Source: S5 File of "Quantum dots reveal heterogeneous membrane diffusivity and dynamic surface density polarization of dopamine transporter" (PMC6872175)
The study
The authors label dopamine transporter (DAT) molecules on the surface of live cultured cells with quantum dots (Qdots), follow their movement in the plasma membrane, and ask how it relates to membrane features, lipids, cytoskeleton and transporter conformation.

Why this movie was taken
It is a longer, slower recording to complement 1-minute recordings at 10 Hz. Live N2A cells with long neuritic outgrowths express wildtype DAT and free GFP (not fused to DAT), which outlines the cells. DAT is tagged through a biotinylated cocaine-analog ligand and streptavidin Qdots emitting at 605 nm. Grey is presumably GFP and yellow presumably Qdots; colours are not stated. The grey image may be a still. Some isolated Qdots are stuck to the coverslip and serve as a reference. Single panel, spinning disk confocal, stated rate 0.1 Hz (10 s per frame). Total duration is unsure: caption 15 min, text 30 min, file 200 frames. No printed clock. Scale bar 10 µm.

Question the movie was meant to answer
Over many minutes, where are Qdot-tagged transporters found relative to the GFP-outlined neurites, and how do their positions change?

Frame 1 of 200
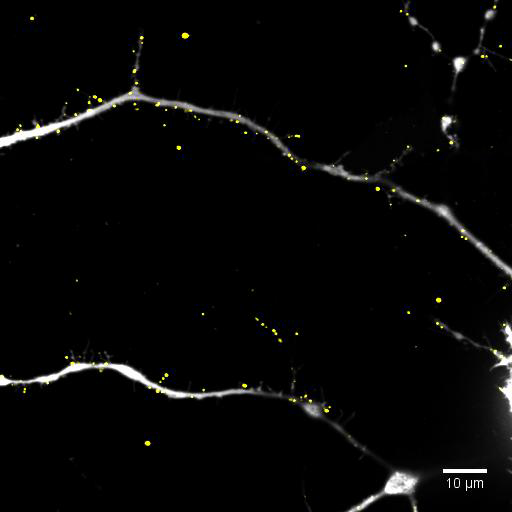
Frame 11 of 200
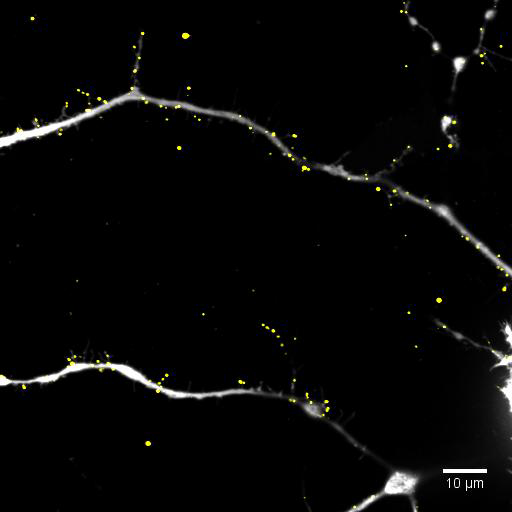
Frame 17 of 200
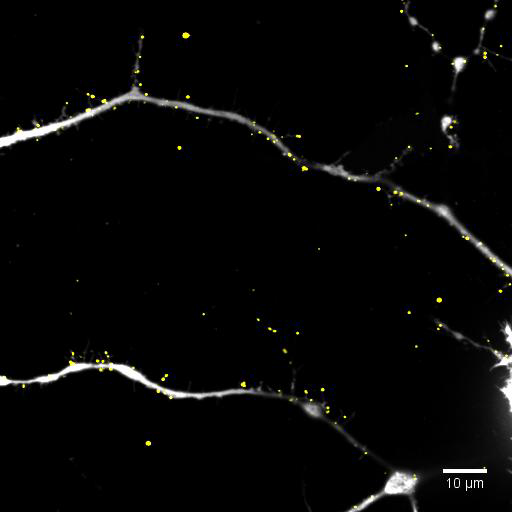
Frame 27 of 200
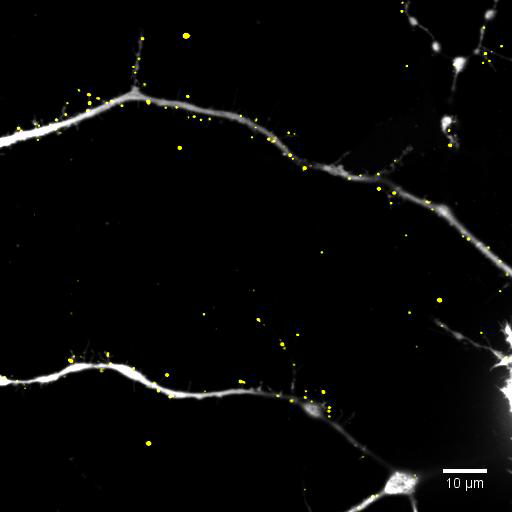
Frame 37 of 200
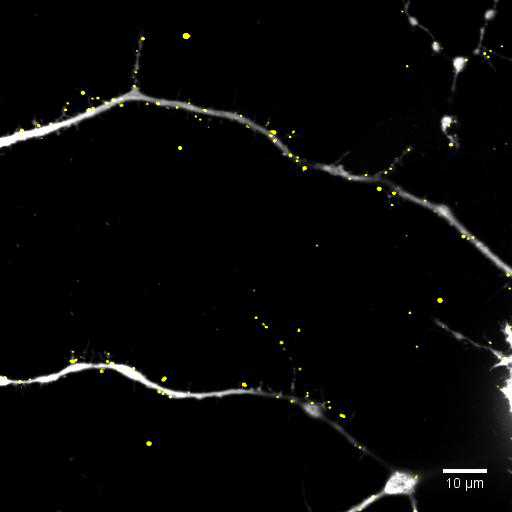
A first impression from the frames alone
Surface DAT keeps to one persistent process that holds almost no visible GFP. Seen: Qdots occupy the same curved path, up to about 14 µm long, from first frame to last, with almost no GFP beneath it. They spread and bunch along it but do not scatter sideways over the coverslip. Inference: a very thin membrane process (filopodium, retraction fibre or nanotube-like bridge) carries surface transporter where a cytoplasmic marker shows none, so a GFP mask would miss DAT-bearing membrane. Alternatives: the process grew or moved after a still GFP image was taken, or it lies out of the GFP focal plane. The cocaine-analog tag may itself favour such membrane.

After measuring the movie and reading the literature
Tagged dopamine transporters trace a nearly GFP-dark filopodium
In one field, quantum-dot-tagged dopamine transporters move back and forth along one thin track about 13 µm long, probably a cell process too thin for the GFP filling the cell to show it clearly, and the paper already draws this track in its Figure 3.

The decisive test, a live membrane stain, cannot be run on these files. That the line is a membrane process is therefore inferred.

What is seen: one curved row of Qdots in one field. The grey image is a still, and stuck Qdots drift together by about 5 px. After correcting this, the spots collapse onto one line pointing into a GFP-positive stub on the lower neurite. Its distal 11 µm is as narrow as a stuck dot, 0.61-0.73 µm against 0.58-0.98 µm. There were 458 detections on it and none on 391 µm2 of bare coverslip; at a three-fold lower threshold, 606 and 7, all 7 at one stuck dot. It was occupied in 187 of 200 frames.

Several measurements limit this. Almost no spots fall 14-15 µm from the tip, where the line meets the stub, and the fast movie has a gap there too, so passage between the two is not shown. Occupancy falls with time and the tip is empty after about frame 150; a side branch was seen only in the first 53 frames.

GFP falls from about 39 levels at the stub to below 1. A faint trace in Qdot-free frames may be real or compression residue. With 82% of the grey image exactly zero, GFP is below the display floor, not proven absent.

The same line appears in the fast movie of this field. An independent N2A field has an 11 µm track past the end of a fading GFP process, but the fast movie of that field shows no Qdot there. So two of two fields, one track each.

The simplest reading is an ordinary filopodium too thin to show soluble GFP, about 80%. Both halves are known: DAT is enriched in filopodia and nanotubes, and membrane-targeted protein reveals small protrusions better than cytosolic protein. A detached retraction fibre, growth before the still, or a focal offset remain possible. A bridge is not supported. Nor is DAT specificity: D2DR-Qdots also trace thin lines in Fig 4b.

The paper already plots this. Fig 3d is the projection of the movie, and Fig 3c gives tracks; both draw the line over black background. The text says many protrusions were explored by DAT-Qdots but, in the passages read, does not comment on the missing GFP. What remains is a practical caution about GFP masks. Interest is low.

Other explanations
1. The process grew or moved after the GFP still: about 8%. The path is fixed from S4 through S5, which argues against movement during the movies; growth before S4 is not excluded. A faint grey trace on the axis argues weakly against it. 
2. The process is out of the GFP focal plane: about 6%. Its spots are as narrow as stuck dots, so it lies near the Qdot plane; a focal offset between channels is untested. 
3. Retraction fibre or membrane remnant no longer continuous with the cell: about 5%. The near-empty stretch at the join and the late loss of spots at the tip would fit, and equally fit sparse sampling. 
4. Stuck Qdots or drift streaks: about 1%; spots move micrometres along the line after drift correction. 
5. The cocaine-analog tag directs DAT there: not tested here, and not exclusive with the above. In PMC5511133 a fluorescent cocaine analogue did not significantly change wildtype DAT in filopodia.

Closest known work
PMC6872175 (source, opened): the same structure plotted in Fig 3c,d; does not comment on the missing GFP. 
PMC5511133 (opened; nearest independent paper): DAT accumulates in filopodia in neurons and non-neuronal cells and is enriched in cell edges and cell-connecting nanotubes (citing Caltagarone 2015, not opened); ensemble imaging of tagged DAT, no single-molecule tracks, not about GFP fill. 
PMC9278655 (opened): cytosolic fluorescent protein under-reports spines, filopodia and thin processes that a membrane-targeted one shows; neurons, not DAT. 
PMC12921695 (listing only, not opened): multicolour Qdot tracking of DAT A559V. 
Left as new: only the remark, for this field, that a GFP mask would miss some transporter-bearing track.

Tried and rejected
Drift and stuck dots as the cause: rejected after alignment on four stuck dots. 
Bridge to another cell: the path ends near (253,316), short of the upper neurite. 
Ordinary thick neurite branch: log-stretched GFP shows only the proximal stub and faint patches. 
Zero background as a threshold effect: lowering the threshold from 60 to 20 adds only 7 spots, at one stuck dot. 
A first S3 check looked at the wrong coordinates and a high threshold missed the track; corrected in a check. 
S2 as a repeat: came out negative. 
Late tip retraction: cannot be told from sparse sampling, so not claimed. 
Faint GFP on the axis: cannot be told from codec residue.

